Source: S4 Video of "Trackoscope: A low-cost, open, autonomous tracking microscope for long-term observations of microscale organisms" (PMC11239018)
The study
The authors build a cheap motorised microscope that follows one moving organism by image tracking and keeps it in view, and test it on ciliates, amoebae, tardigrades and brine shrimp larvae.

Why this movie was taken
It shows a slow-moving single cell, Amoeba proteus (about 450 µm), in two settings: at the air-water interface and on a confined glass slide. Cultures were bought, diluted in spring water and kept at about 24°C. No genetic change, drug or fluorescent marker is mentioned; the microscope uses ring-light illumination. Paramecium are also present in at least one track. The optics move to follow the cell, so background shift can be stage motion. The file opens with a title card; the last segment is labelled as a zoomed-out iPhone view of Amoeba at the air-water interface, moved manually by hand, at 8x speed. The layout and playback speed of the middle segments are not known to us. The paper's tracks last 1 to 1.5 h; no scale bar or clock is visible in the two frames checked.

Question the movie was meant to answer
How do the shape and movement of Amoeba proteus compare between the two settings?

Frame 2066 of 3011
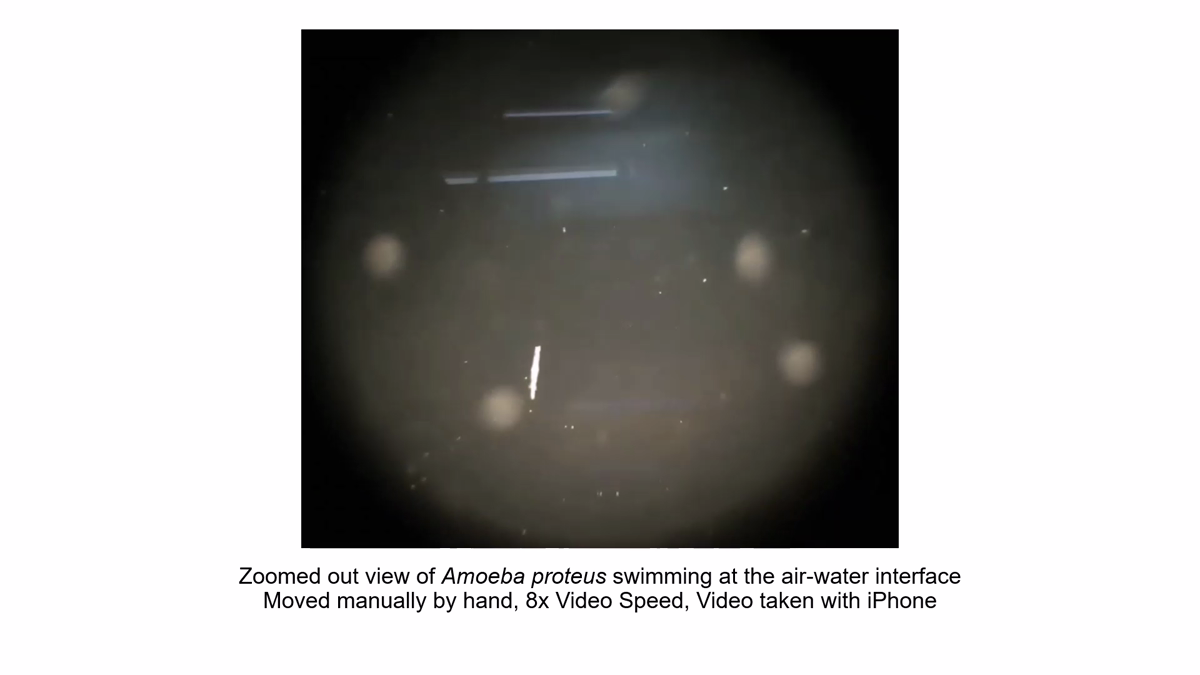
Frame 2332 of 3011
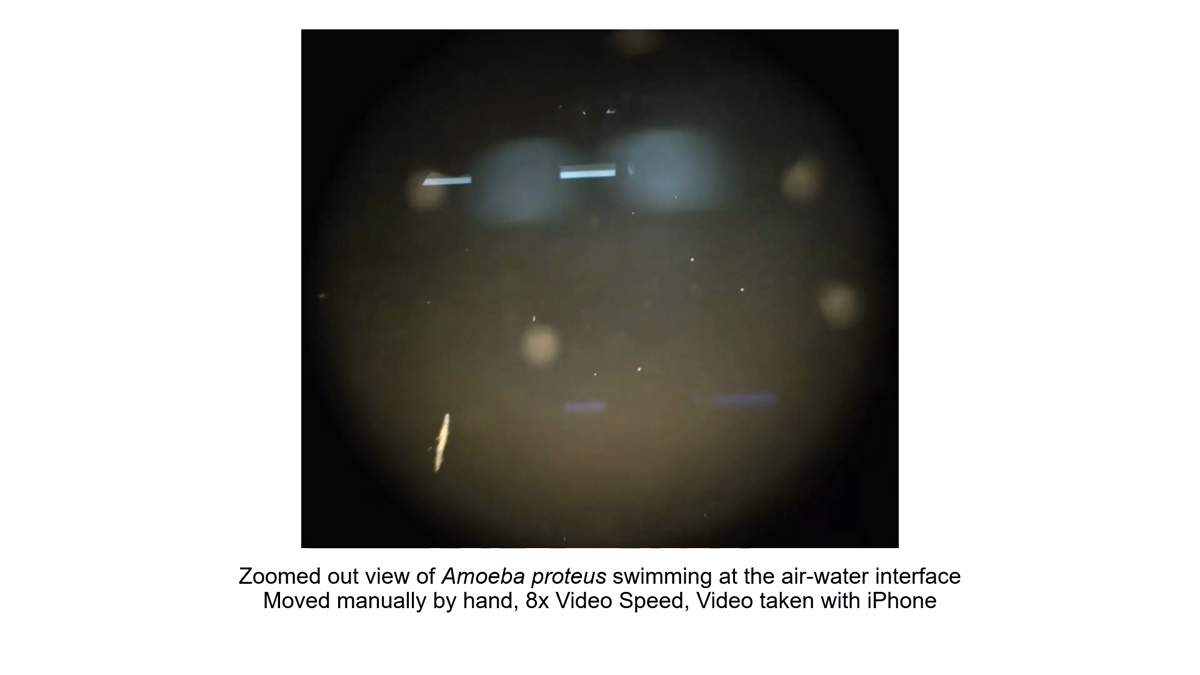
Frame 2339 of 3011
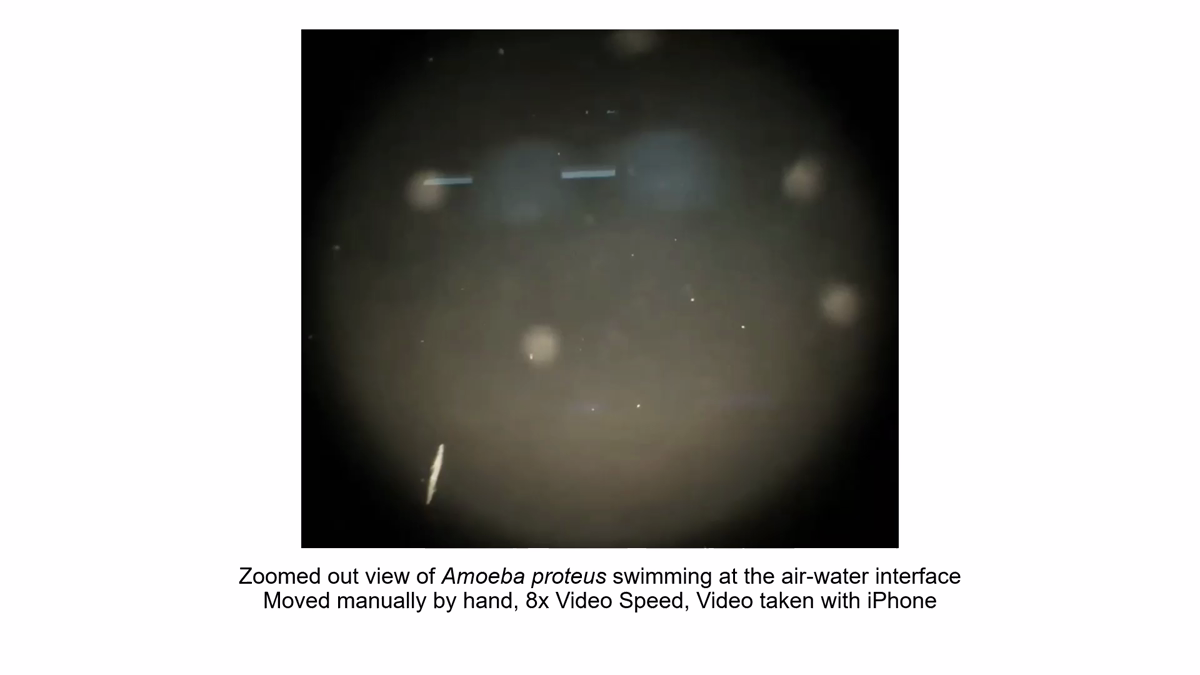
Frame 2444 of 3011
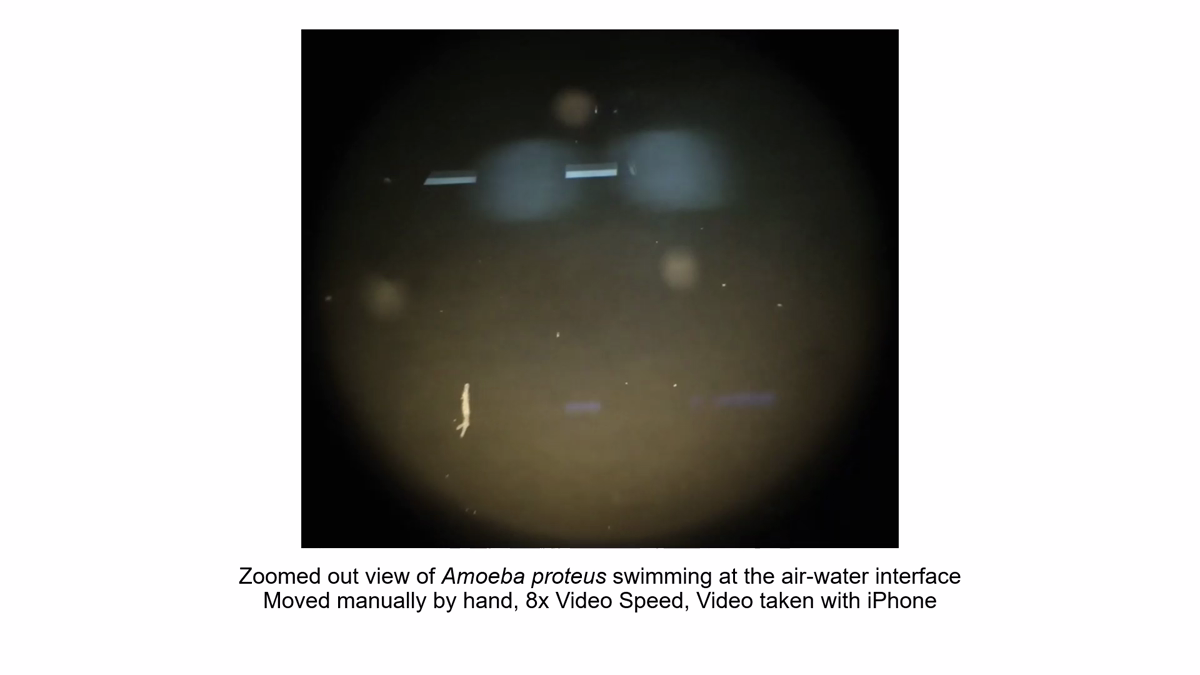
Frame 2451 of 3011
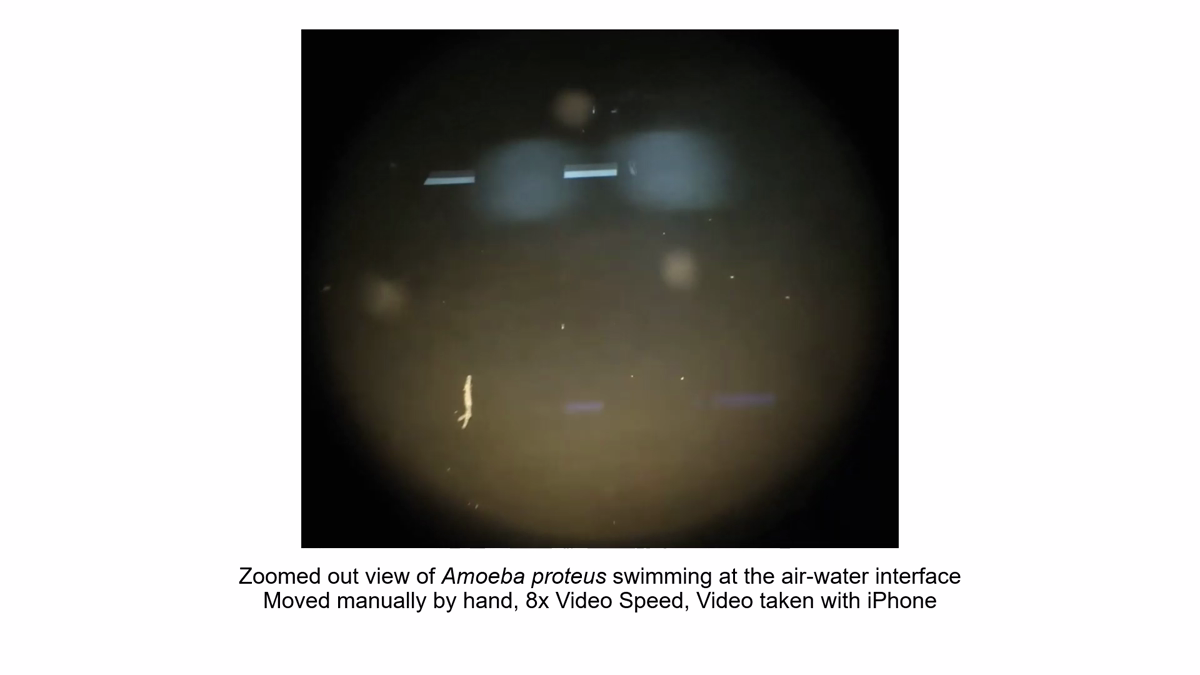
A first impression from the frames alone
A side branch moves along the body while both cell ends stay level with a nearby speck: possible treadmilling without traction. Seen: a small side pseudopod appears near the lower end (2237) and its base shifts past mid-body by about 2323–2339 while it shrinks to a nub. Body length changes little, and the neighbouring speck keeps its place beside the cell. Earlier estimates give about 4–5 µm/s for a 450 µm cell. Established: in crawling amoebae the gelled wall is fixed to the ground and new wall is built in front. Inference: here the wall may move rearward past both ends, so internal streaming and wall turnover run at crawling speed but yield almost no advance relative to the water. The cell may therefore separate its motor from its travel.

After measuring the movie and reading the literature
Floating amoeba's side branches travel toward its tail
In two recordings of floating Amoeba proteus, side projections moved steadily from front to tail at a few micrometres per second while the cell kept its length, but the movie cannot show whether the cell itself stayed still in the water.

An amoeba crawling on glass keeps its gelled wall still against the ground. The first reader proposed that in a floating cell the wall instead runs rearward while the cell goes nowhere. Two tests that this needs cannot be run: no mark is fixed in the wall, and no speck is known to lie at the cell's depth.

The branch movement itself is real. It goes from 0.83 to 0.50 of body length in 38 s, about 4.4 µm/s for an assumed 450 µm cell, while length stays at 50-57 px. Six of six other hand-followed landmarks on the two flanks go the same way at 0.30-0.72 px/s. Because hand-picking could bias this, I ran a cross-correlation that picks nothing: the best shift is tailward in 14 of 14 short windows, and it beats a shuffled-frame null in 23 of 24 tests; the failure is on the left flank before the branch appears. In the Trackoscope floating panel one projection was measured (0.20 to 0.72 of length in 141 s, 1.7 µm/s) and a second was seen by eye, 2 of 2 in the windows viewed. So rearward transport of surface features is seen in 2 of 2 floating recordings, possibly of one cell. That these features are wall material and not a shape wave is inferred.

Whether the cell advances in the water remains open. The near speck drifts only 0.03 px/s over 104 s, although it shifts about 3 px along the body during the branch event. Of 17 other speck tracks, 12 drift toward the cell's front, 3 do not drift, 1 is unclear and 1 goes the other way. They do not move as one sheet. The near speck passes around a limb tip while staying close, which fits loose tethering, entrainment, or a free particle in shared film. I cannot choose. By physics (inference), a wall sliding rearward without slip should push a slender cell forward, so standing still would need a membrane that does not follow the cortex.

The paper does not report this (text, Fig 5, rebuttal, S1 File). The nearest work opened is PMC12849310: detached Dictyostelium with rearward cortical flow and a stationary membrane. Suspended Dictyostelium also carry side bumps rearward faster than they swim. What is left as new is a measurement in A. proteus at the water surface, and older unopened work on unattached A. proteus may cover even that. It is a new case of a known kind, of modest interest.

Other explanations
About the marker (these exclude one another):
1. Near speck tethered to or entrained by the cell (about 45%). For: near-zero drift for 104 s while 12 of 17 tracks drift; still beside a limb tip at about 3001. Against: gap of several px from the cell; it passes round a limb tip as the limb swings, so not rigidly fixed; 3 short far tracks also show no drift.
2. Free particle in a shared film, with the cell truly not advancing (about 35%). For: those 3 tracks; the second branch grows out toward the speck. Against: 12 of 17 tracks drift; no speck of known depth.
3. Some mix of flow, parallax and hand motion that cannot be resolved (about 20%). For: non-rigid speck motion, opposite-moving track 9. Against: position control did not remove the drift of the long tracks.

About the branch:
4. Shape wave or branch sliding over a still wall (about 15%). For: only shape is seen. Against: both flanks shift together.
5. Camera or segmentation artefact (under 5%). Against: measured along the cell's own axis between its ends; shuffled-frame null beaten in 23 of 24 tests; repeats in another recording.

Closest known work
Nearest: PMC12849310 (opened at matching passages). Detached Dictyostelium: retrograde cortical actomyosin flow and surface waves, slower toward the rear, while surface beads and membrane do not move. Same: features run rearward in an unattached cell. Differs: species, cell size, cortex and membrane actually labelled.

PMC3212573 (opened): suspended Dictyostelium side bumps travel to the rear (about 13 µm/min in tail-attached cells, essentially the same when free) while swimming cells advance about 3 µm/min. Same: bumps move faster than the cell. Differs: species; net swimming was measured.

PMC3305346 (opened): curvature waves run front to back at about 35 µm/min in non-adherent Dictyostelium; material transport not shown, the same limit as here.

PMC3770602 (opened): lateral projections move rearward on the cell but stay fixed relative to medium or substrate; membrane label does not flow back.

PMC9986612 (opened at matches): in crawling A. proteus the membrane moves forward with the cell.

Recalled only: Grebecki on unattached A. proteus and the fountain phenomenon; not found, so prior report in this species is possible.

Left as new: only the measurement in A. proteus at the air-water interface.

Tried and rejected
First segmentation caught the caption, redone. Similarity frame from far specks rejected as water reference (residuals to 8 px). My earlier statement that every other speck drifts front-ward was wrong: it covered 12 tracks; with all 17, four do not clearly drift and one reverses. Hand-picked landmarks replaced as main evidence by the pick-free test. Frames 2101, 2143, 2149, 2347, 2365 left out of kymographs and the a check near/landmark analysis. Scale-bar pixel checks failed twice.

